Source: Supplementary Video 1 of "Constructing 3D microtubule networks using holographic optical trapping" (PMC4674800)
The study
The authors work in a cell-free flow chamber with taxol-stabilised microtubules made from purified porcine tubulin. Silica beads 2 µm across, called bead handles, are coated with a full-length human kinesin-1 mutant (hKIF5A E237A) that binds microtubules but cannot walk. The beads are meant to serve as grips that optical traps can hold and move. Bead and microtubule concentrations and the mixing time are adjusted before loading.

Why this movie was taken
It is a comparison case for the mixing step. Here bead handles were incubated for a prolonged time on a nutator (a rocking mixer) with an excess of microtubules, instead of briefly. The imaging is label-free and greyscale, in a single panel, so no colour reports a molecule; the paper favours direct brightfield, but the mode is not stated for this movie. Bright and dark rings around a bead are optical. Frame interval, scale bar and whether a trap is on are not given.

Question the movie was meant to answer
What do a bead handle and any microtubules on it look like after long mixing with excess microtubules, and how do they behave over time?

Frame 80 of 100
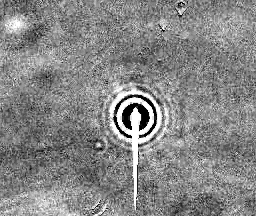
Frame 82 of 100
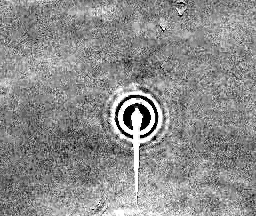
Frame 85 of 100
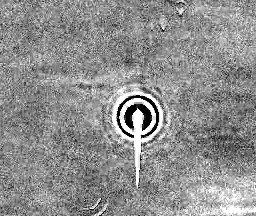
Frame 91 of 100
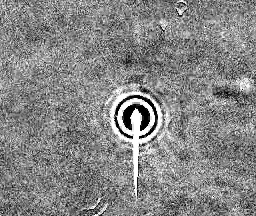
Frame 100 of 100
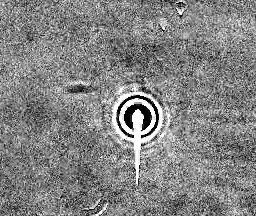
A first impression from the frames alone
Long thin line trails from the held bead and stays while loose material is carried off. Seen: a thin line parallel to the drift leads away from the bead by about frame 92, reaches the view's edge by frame 94 and is followed more faintly to frame 100, while a loose body is swept away. Known: taxol-stabilised microtubules can be many micrometres long, and E237A kinesin-1 binds without walking. Inference: one microtubule or a small bundle is clamped to the bead at one end and pulled straight by drag. This is the best filament candidate in the movie and the clearest support for an aster-like product. Its junction with the bead is hidden by the rings.

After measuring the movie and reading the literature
A long thread stays hooked to a bead
Near the end of one movie, a thin straight thread stretches from one bead to the edge of the view and stays there while loose material drifts by, as expected if the bead holds one end of a microtubule or small bundle.

This concerns one line on one bead in one movie. The decisive controls, labelled tubulin and motor-free beads, do not exist here, and my direct test of clamping did not hold up, so the claim is limited.

Beads coated with a kinesin that grips microtubules but cannot walk were mixed for long with excess microtubules. The first reader saw a thin line leave the bead late in the movie and proposed a microtubule clamped at one end.

The line is real. A detector of its shape gives 10-32 right of the bead in frames 1-90 and 41-77 in frames 92-100. Over frames 93-96 its contrast is 36.8, against 6.0 in the same rows on the left and 3.6-9.9 in blanks. The detector also answers to blobs and bodies (up to 42 on the left), so the continuous shape matters as well as the number. A known microtubule in Supplementary Video 2 is only just detected.

Does it stay? Loose bodies advance 59 px in frames 93-96 and 52 px in 97-100. The line's inner visible end begins near x = 165-175 in frames 93-95 and near 180-185 in frame 99. So it recedes or fades by 10-15 px, far less than the drift but not zero. The line also moves downward, so it is not fixed to the camera. At first this looked like rotation about the bead. With the two frames overlapped by the loose body removed, the hinge position is unconstrained, and one pairing shows no rotation. A filament held at or near the bead remains the best account, at about 80%; slow slip or a filament in slower fluid is not excluded.

That it is a microtubule or bundle (about 70%) is inferred from the sample. The motor bond, the number of filaments and drag as the cause of straightness are untested. One line is poor evidence for an aster.

The sequence is suggestive: a body passes the bead in frames 86-89 and leaves, and the line appears joined to it in 92-93 and stays. This could be capture from flow, or a filament already attached swinging into focus; the body was not clearly slowed at the bead.

The paper mentions asters and meshworks for this video and shows no still of it; it does not describe this line. Microtubules on bead handles and near-instant binding are the basis of its method, and microtubules on trapped beads are known elsewhere (PMC5484680). It is a sound observation with a probably ordinary cause.

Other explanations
(1) Free filament passing, or one slipping off late (about 12%): at the measured drift the inner end should move more than 110 px and does not, and nothing shows on the left in frames 93-96; but the 10-15 px recession leaves room for slow slip or for a filament in slower fluid. (2) Held fibre or debris that is not tubulin (about 10%): cannot be excluded. (3) Camera-fixed pattern or compression (under 3%): no line in frames 1-90, and it moves downward in every variant tested. (4) Motion streak of a fast body (under 3%): streaks at frames 85 and 90 last one frame. (5) Two histories for a held filament. Capture: body A enters at 83, passes the bead's upper edge in 86-89 and leaves right, and the line appears joined to it in 92-93. Or reorientation: a filament already attached but out of focus swung into view. Body A was not clearly slowed at the bead (17.7 and 12.2 px per frame against 21.3 and 15.0 for another body), which does not help capture. Absence of a line on the left in earlier drift is uninformative in frames 42-66, where a blob covers the area.

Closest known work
Nearest opened: PMC4674800 (source, opened in full). Same beads, motor and label-free view, with microtubules attached to bead handles; it does not describe this trailing line. PMC5484680 (opened, passages around search words): microtubules attached to optically trapped beads, but by biotin-neutravidin, with labelled tubulin and bead oscillation instead of flow. Abstract only: PMC12377632 (tethered DNA stretched in shear flow; different polymer and anchor) and PMC4379470 (microtubule bundles in hydrodynamic flow; no bead). Left as new: only one undescribed instance of a line staying beside a bead in drift.

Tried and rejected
Hinge at the bead as proof of clamping: withdrawn, because it depends on frames 92-93. Camera-fixed or display artefact: rejected. Free passing filament: disfavoured, not excluded. The bright white spike below the bead as a filament: rejected, because similar vertical spikes lie below beads in S3, S2 and Figs 2-4, always along the image column, so saturation smear is likely. Bead displacement as a gauge of tether drag: flow in the bead's plane is too poorly sampled. One filament or several by contrast: inconclusive. Parallel stripes in 97-100 were not read as extra filaments, since defocus fringes look the same.

